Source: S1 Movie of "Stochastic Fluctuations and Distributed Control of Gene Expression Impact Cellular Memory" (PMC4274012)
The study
The authors use human 911 cells (described as a human embryonic retinoblastoma line) with single copies of two reporter genes, one for cyan (CFP) and one for yellow (YFP) fluorescent protein, at independent genomic sites, each driven by an identical CMV promoter. They follow reporter levels over different time-scales, using flow cytometry, time-lapse imaging and simulations.

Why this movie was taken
It is the time-lapse of the clone carrying the original, long-lived reporter proteins; another clone carries destabilised versions. Cells were seeded sparsely in a dish under normal culture conditions and filmed on a confocal microscope (10x objective), one image every 10 min for five days. The file has fewer frames than that implies, so the time per movie frame is uncertain. Single panel; no clock or scale bar seen in the first and last frames. Colours are artificial, red and green: Fig 1 gives CFP red and YFP green for all movies, but this caption's word order suggests the reverse. Cells with both show a proportional mixture (yellow to orange tones); cells with neither are black.

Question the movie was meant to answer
How do the levels of the two reporters in individual cells and their descendants behave over time?

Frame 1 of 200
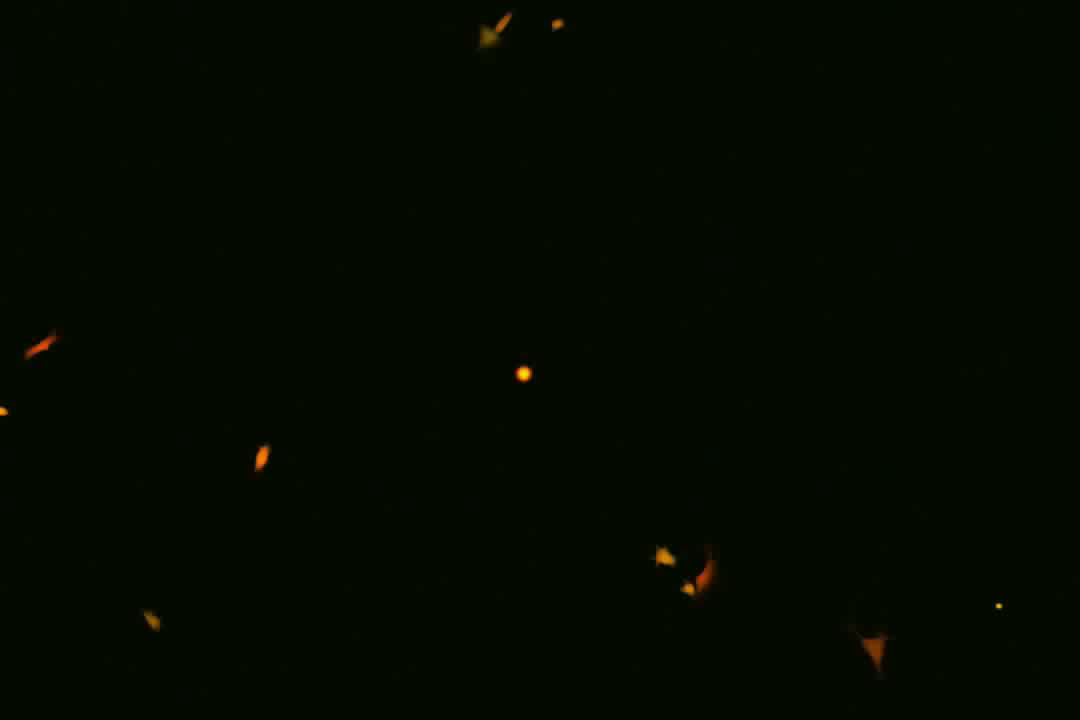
Each of these human 911 cells carries one CFP and one YFP gene at separate genomic sites, both driven by the same CMV promoter and served by the same transcription and translation machinery. Changes in that shared machinery should move both reporters together, whereas chromatin changes or transcriptional bursts at one site should shift their ratio. Because these reporter proteins are long-lived, a cell's level integrates past synthesis and falls mainly by dilution through growth and division. Daughters should therefore inherit their mother's mixture, and the movie asks how long descendants keep it.

The culture is now a sparse founder population of about a dozen visible fluorescent cells, isolated or in small groups, so lineages should at first be easy to follow. Nearly all contain both proteins, but the balance already differs: two neighbours in one small group have a fairly even mixture, while the elongated cell beside them is skewed toward one reporter, as is a spread, triangular cell nearby. Since these cells share a medium, the difference probably reflects each cell's own expression history. Most are spindle-shaped or angular, so they have attached. One isolated cell is round and very bright; it may be in mitosis or poorly attached, and rounding concentrates signal, so its brightness need not mean higher expression.

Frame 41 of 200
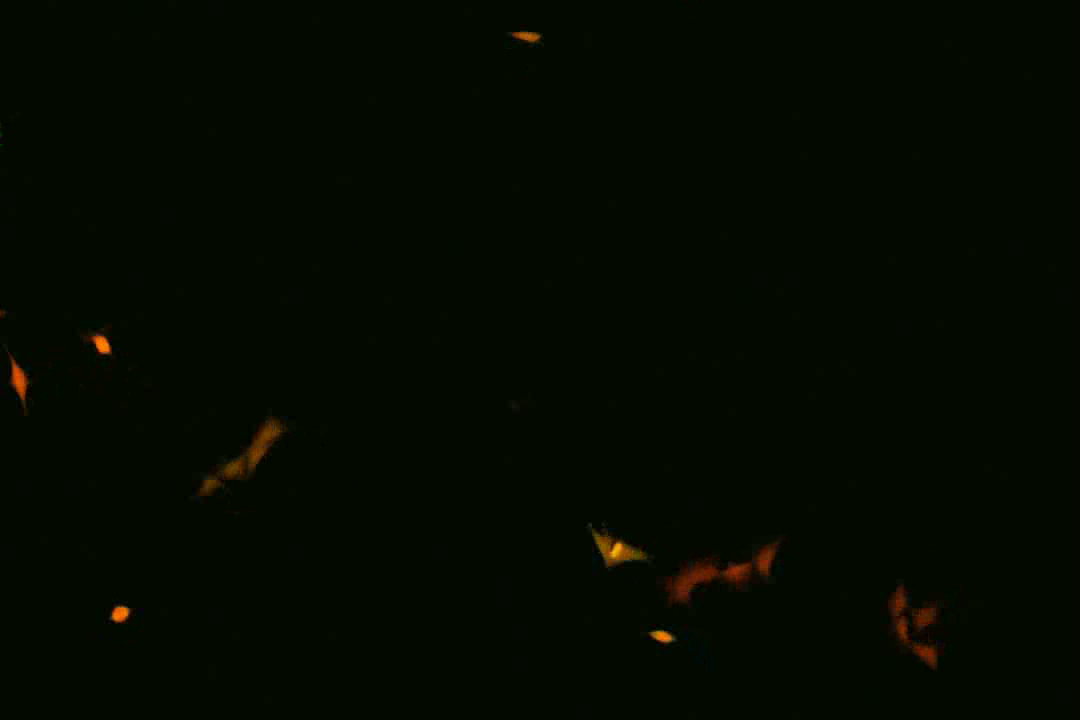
The founders are now becoming small clones, and most daughters keep roughly their mother's reporter balance. In the lower group, the skewed, elongated cell and the triangular cell each rounded up, brightened and split into dim, spread daughters, and both lineages now have about four cells. The centre-left founder has also reached four and the left-edge skewed founder two, each close to its founder's ratio, as expected if long-lived CFP and YFP are shared at division. The brief brightness fits mitotic rounding; the later dimness reflects flattening, probably with some dilution. The memory is not exact: in both lower skewed lineages the weaker reporter fell by about a third relative to the other over the first 20 to 25 frames.

Proliferation is uneven: the two even-mixture neighbours have not clearly multiplied, although the brighter one has respread around a compact bright body of uncertain origin. The lower-left cell has not visibly divided, and its ratio slid by about a quarter, even where the signal was not saturated, which suggests unequal synthesis from the two loci. A cell with essentially one reporter sat at the left edge for about 20 frames and then left the view. The isolated round cell never spread, then dimmed and left only a faint trace, so it probably died or detached rather than being in mitosis.

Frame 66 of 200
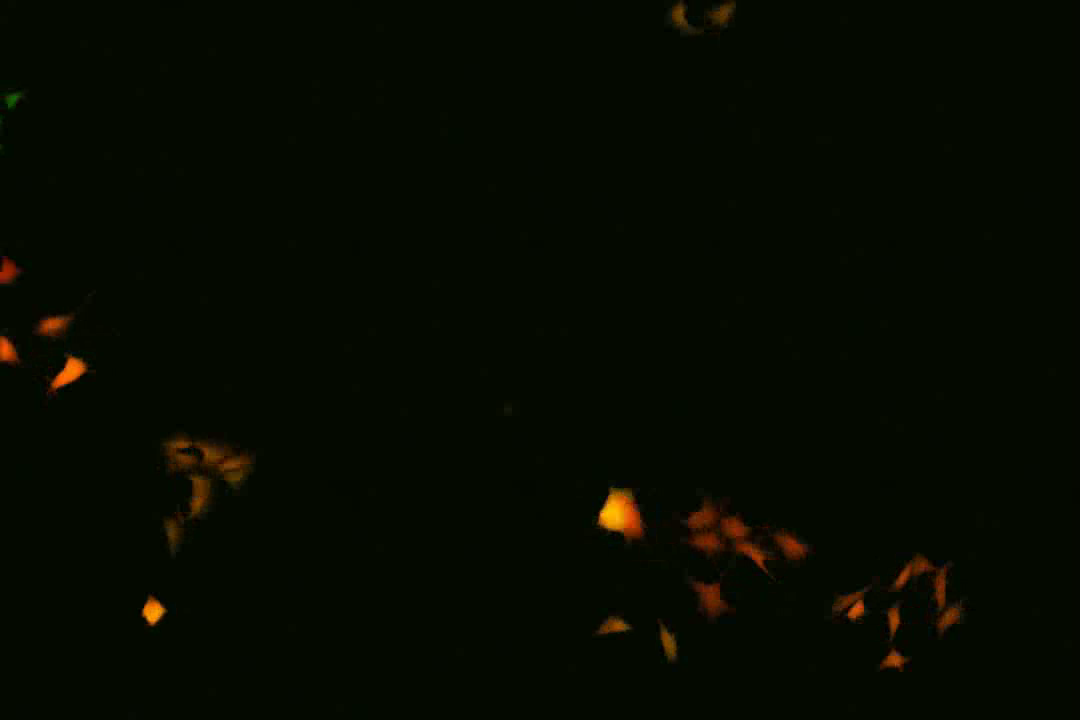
The clones keep expanding, and daughters largely retain their lineage's balance, now through a further round of division in several of them. The spindle-shaped even-mixture cell rounded up, brightened and split into two bright daughters, which drew together again before separating as dim, spread cells with a matched mixture. The other even-mixture cell also divided and went on multiplying. Its descendants now mingle with the skewed clone, yet each keeps its own colour. That argues against local environment setting the ratio and fits slow turnover of inherited protein.

The bright mass there is probably several cells drawn together, since they were spread and dim just before; its brightness is mostly thickness rather than new synthesis. The lone lower-left cell remains undivided and has drifted part of the way back toward an even mixture, which weakens the case for a lasting shift.

A cell with essentially one reporter is again at the left edge, probably the one seen there earlier or a relative. Its other locus may be silent or weakly expressed, but its history is partly off-field.

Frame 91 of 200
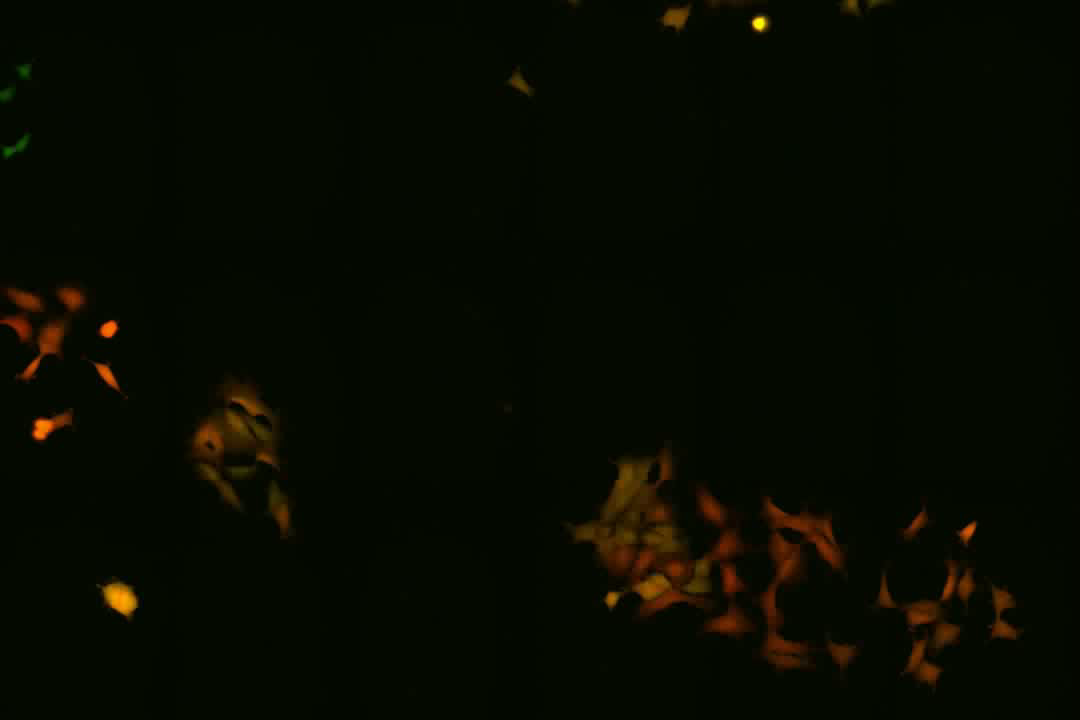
The clones have roughly doubled and begun to merge, yet inherited reporter balance still marks each lineage. In the two skewed clones on the lower right, individual cells rounded up brightly, one as a joined pair probably in late division, and dim, spread cells of the same balance now fill the gap between the clones. The neighbouring bright mass flattened into a sheet of many even-mixture cells with skewed cells along its lower edge, confirming it was a contracted cluster. Contact has not evened out their ratios.

The single-reporter group now has about three cells, still without detectable second reporter, which favours stable silencing or loss of that locus over a brief pause, though more may have entered from off-field.

I called the lower-left cell undivided, but it spread broadly, dimmed and contracted again, so it may be a small cluster. Its balance has meanwhile returned to about where it began. The rise started while it was still flat, dim and far from saturation, and the left-edge clone's ratio held steady over the same frames. This looks like a real, slow fluctuation in the two reporters' relative synthesis, lasting longer than a typical cell cycle here.

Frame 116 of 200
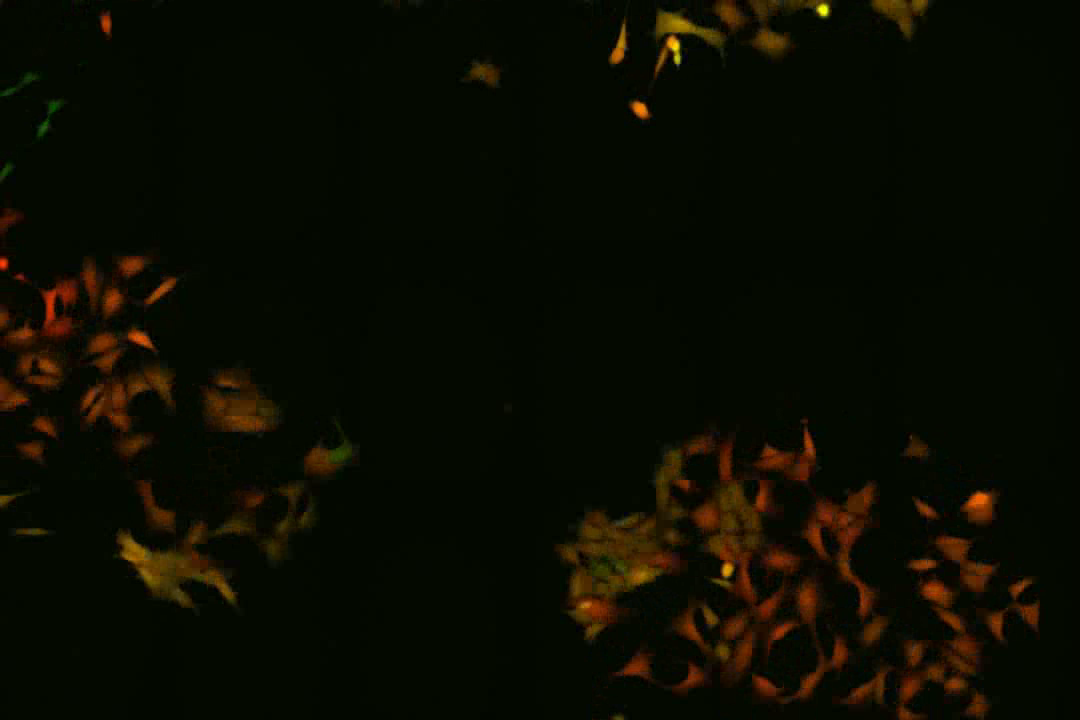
The clones are still dividing and are now interleaving, and most cells keep their lineage's reporter balance. The two skewed lower-right clones have become one continuous population, with bright rounded cells, including a close pair, appearing briefly as expected during division. Even-mixture cells have spread among them without matching them, so retained protein and stable expression at each locus still outweigh shared surroundings. The skewed clone at the left edge has grown several-fold, probably helped by off-field arrivals.

The memory is not perfect, however, and one cell is losing it gradually. In the loosening even-mixture clone at centre-left, a cell at the outer margin shifted toward the reporter seen alone in the single-reporter group: its ratio rose by about half between frames 94 and 112, then held, while the clone around it kept its own. Locus-specific silencing while the other gene stays active could produce this. The cell briefly contracted against a neighbour midway, so its identity across the shift is probable rather than certain. A similar patch appears in the lower-right sheet.

The single-reporter cells still lack visible second reporter. The lower-left body flattened into a broad, lobed sheet with an unchanged mixture, supporting a cluster rather than one cell.

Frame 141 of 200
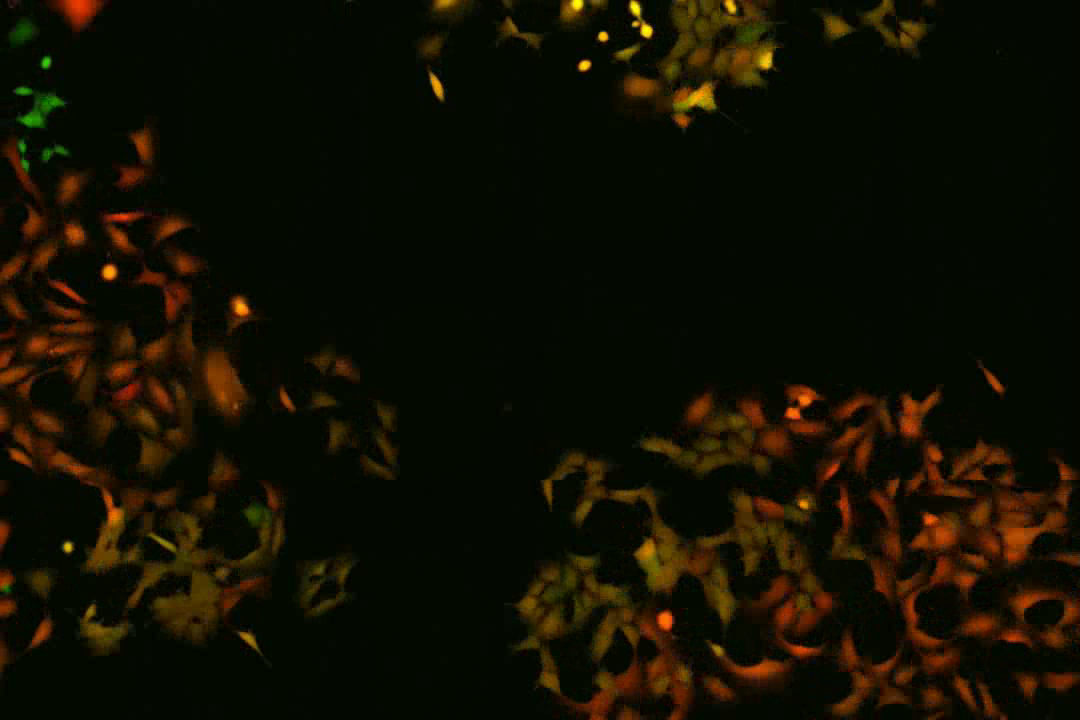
The clones keep proliferating and now meet, while most cells still carry their lineage's reporter balance. In the lower-right population, bright rounded cells and close pairs appear among the skewed cells and are followed by a denser sheet with the same skew, as expected from division with slow protein turnover. Gaps open and close as cells migrate and pull on one another, and even-mixture cells rearrange into strands and islands without converging on their neighbours.

In the centre-left clone, the cell that had shifted toward one reporter stays shifted as it moves from the outer margin into the lower sheet. That favours a lasting change at one locus over a brief fluctuation, though its origin remains unproven.

The single-reporter group has roughly doubled, still without visible second reporter. Its late brightening accompanies compact shapes, so it need not mean more synthesis. Some rounded cells in skewed clones look more even, probably because the stronger signal saturates.

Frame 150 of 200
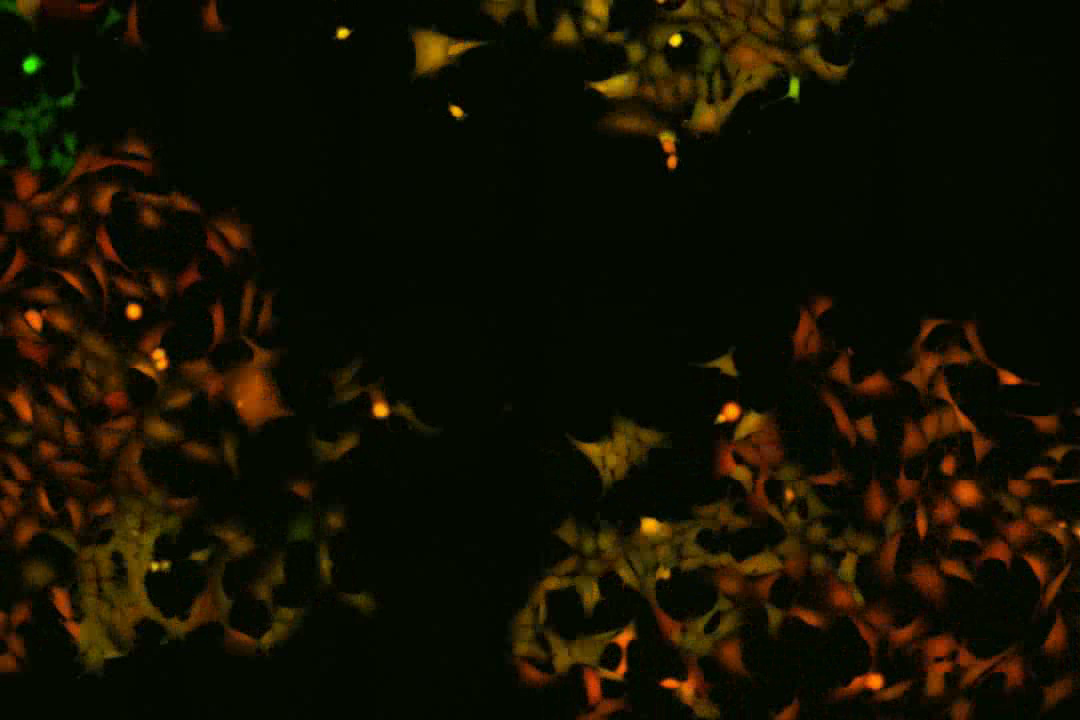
The lineages keep their reporter balance while dividing and migrating. The skewed lower-right population loosens and advances into open space; a bright rounded pair there is probably finishing division. Some even-mixture neighbours move off as a small island without changing ratio.

One unusually large, spread cell at the inner margin of the left-edge skewed clone rounded into a big bright body for about three frames, then flattened again as apparently one large cell. This suggests failed division, such as mitotic slippage or incomplete cytokinesis, probably leaving it polyploid, although temporary detachment could look similar. It regained its former balance once flat.

Most single-reporter cells flattened and dimmed again, supporting shape rather than synthesis as the cause of their brightening. One bright body beside them stayed round, alternating between one and two lobes; it may be a prolonged or failed division, or two poorly attached cells. The second reporter remains undetectable. In the top clone, a cell at the lower margin is drifting toward that same reporter as it spreads and contracts, while its neighbours' ratio holds steady, so this departure is still in progress, though its ancestry is unresolved. The shifted centre-left cell persists, though faintly.

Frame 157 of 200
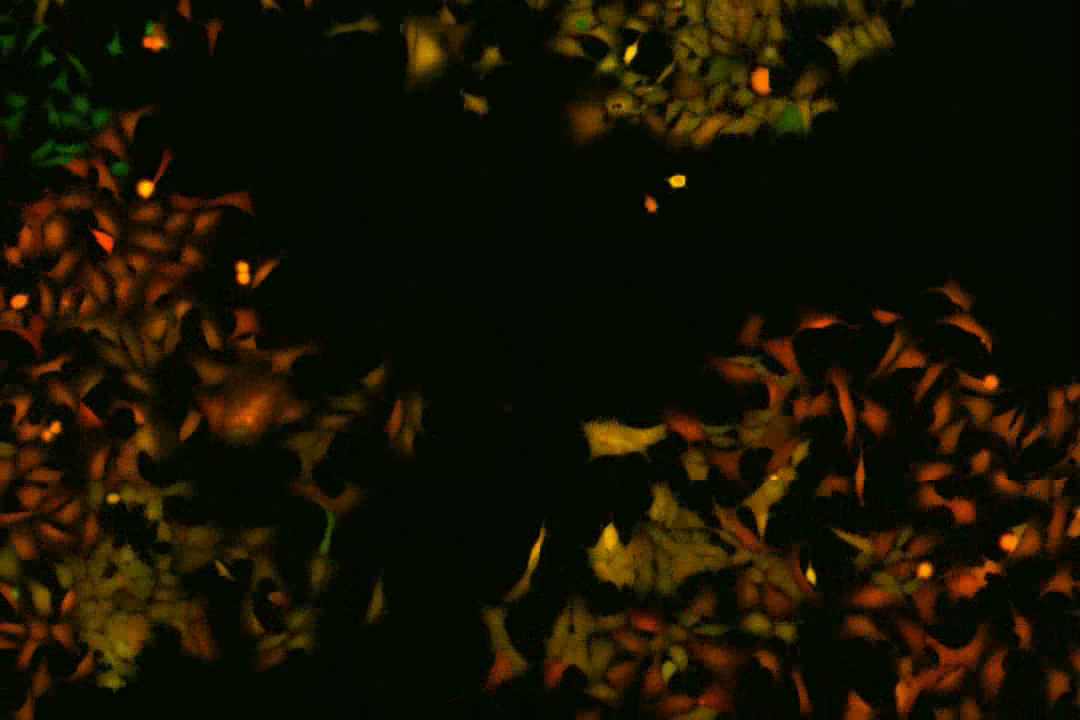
The rare cells that have departed from their clone now keep, or slightly deepen, their bias. The strongly biased cell at the lower margin of the top clone has spread into a broad, dim patch that is at least as biased as before, so its contracted shape did not create that balance. The shifted cell beside the centre-left clone stretched and became clearer, still biased the same way. Both fit a lasting change at one locus: the centre-left shift built up gradually and then held, and the margin cell still leans further from its neighbours. The single-reporter cells have spread to the edge of the skewed clone, still without visible second reporter.

Division continues in the lower-right skewed population: one cell rounded, widened into two lobes and gave way to flat cells with the same skew. The adjoining even-mixture ring opened, probably under contractile tension, leaving strands and compact islands that keep their mixture. The giant cell of the left-edge clone stays spread and apparently undivided, consistent with failed division, though its ploidy remains untested.

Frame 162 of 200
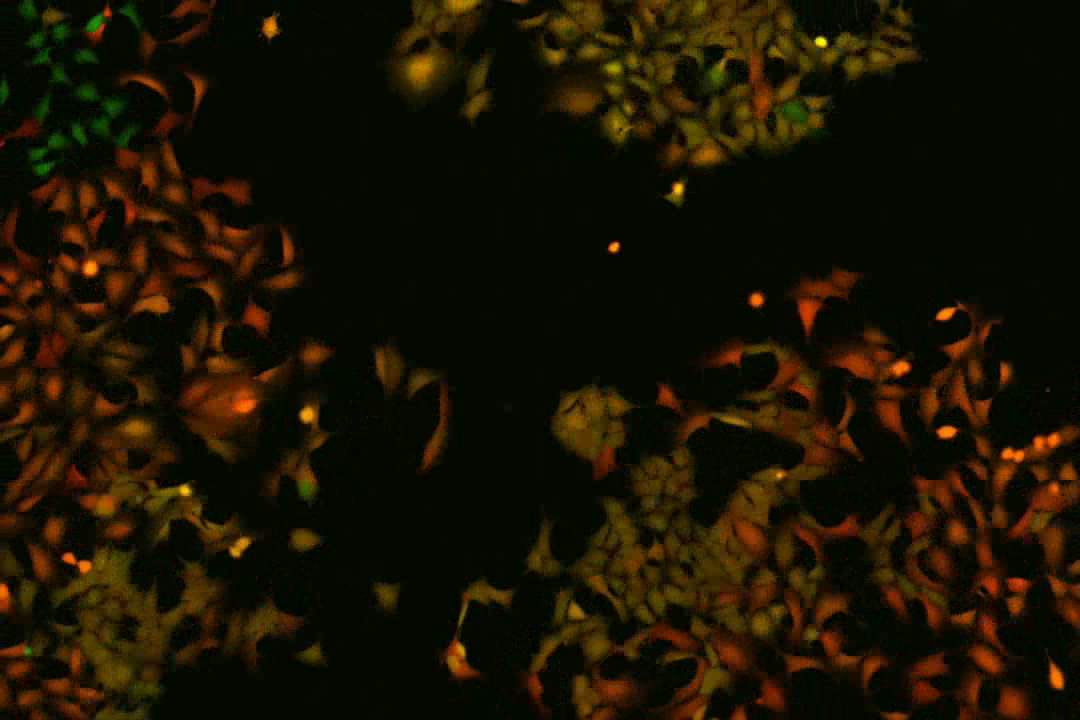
The inherited balance now passes through division even in a cell that differs from the clone around it. Inside the even-mixture top clone, a bright cell skewed toward the opposite reporter from the margin patch flattened and gave way to two adjacent cells with the same skew, probably its daughters. Departures in both directions fit independent changes at the two loci, although this cell could instead have migrated in.

The lower-right skewed population went through a burst of bright rounding, then returned to spread cells of unchanged skew. Four rounded cells now lie in a row there, perhaps two recent divisions. The adjoining even-mixture sheet relaxed into distinct, flatter cells without shifting toward its neighbours.

The shifted cell by the centre-left clone contracted from a thin spindle into a compact body and kept its bias. The single-reporter group brightened as its cells compacted, still without visible second reporter. The giant cell remains spread and undivided.

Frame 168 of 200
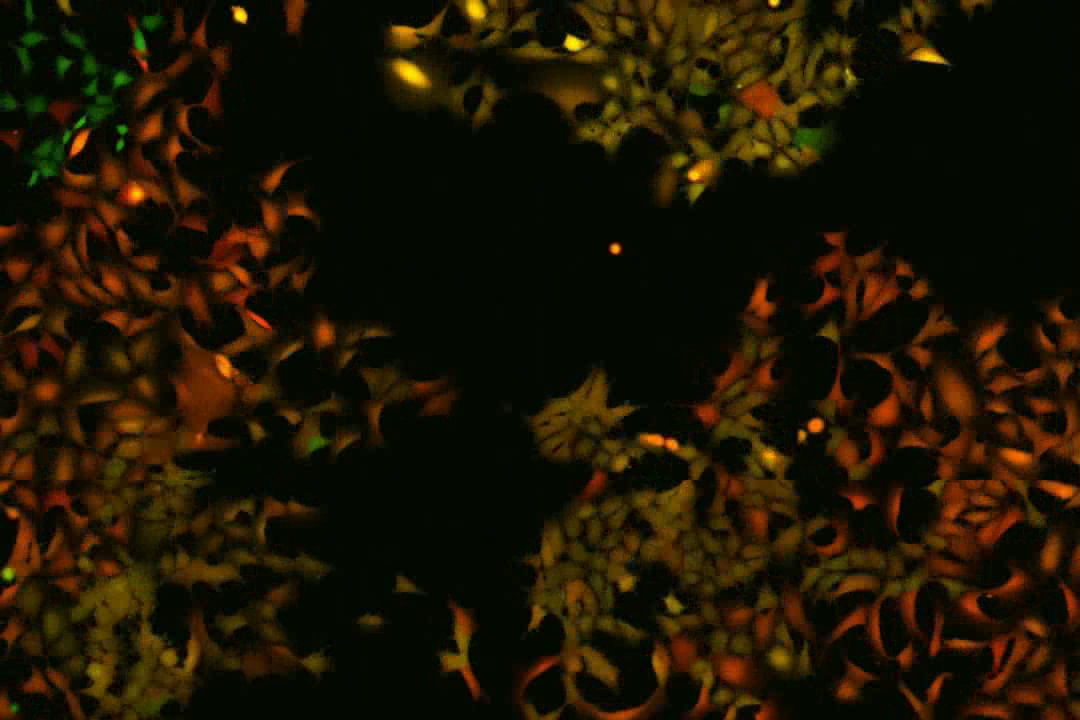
Within the top clone, a cell biased toward the reporter expressed alone in the single-reporter group now seems to have divided without losing its bias. It rounded up brightly, stayed round for several frames, then gave way to two dimmer patches with the same bias. Long-lived protein shared at mitosis would do this whether or not the other locus were still silent. The margin cell, spread and undivided, is moving still further toward that reporter, which suggests that its two genes are still being expressed unequally. The two oppositely skewed daughters nearby have pressed together until their border is lost, and they keep their bias.

In the lower-right population, the row of rounded cells flattened, a new bright doublet appeared and dispersed, and the cells stayed skewed, as expected for repeated division.

Skewed cells now sit among the single-reporter cells, which still show no second reporter. Contact therefore does not restore it, which fits a change within the cell. The shifted cell by the centre-left clone migrates but keeps its bias, and the giant cell remains spread and apparently undivided.

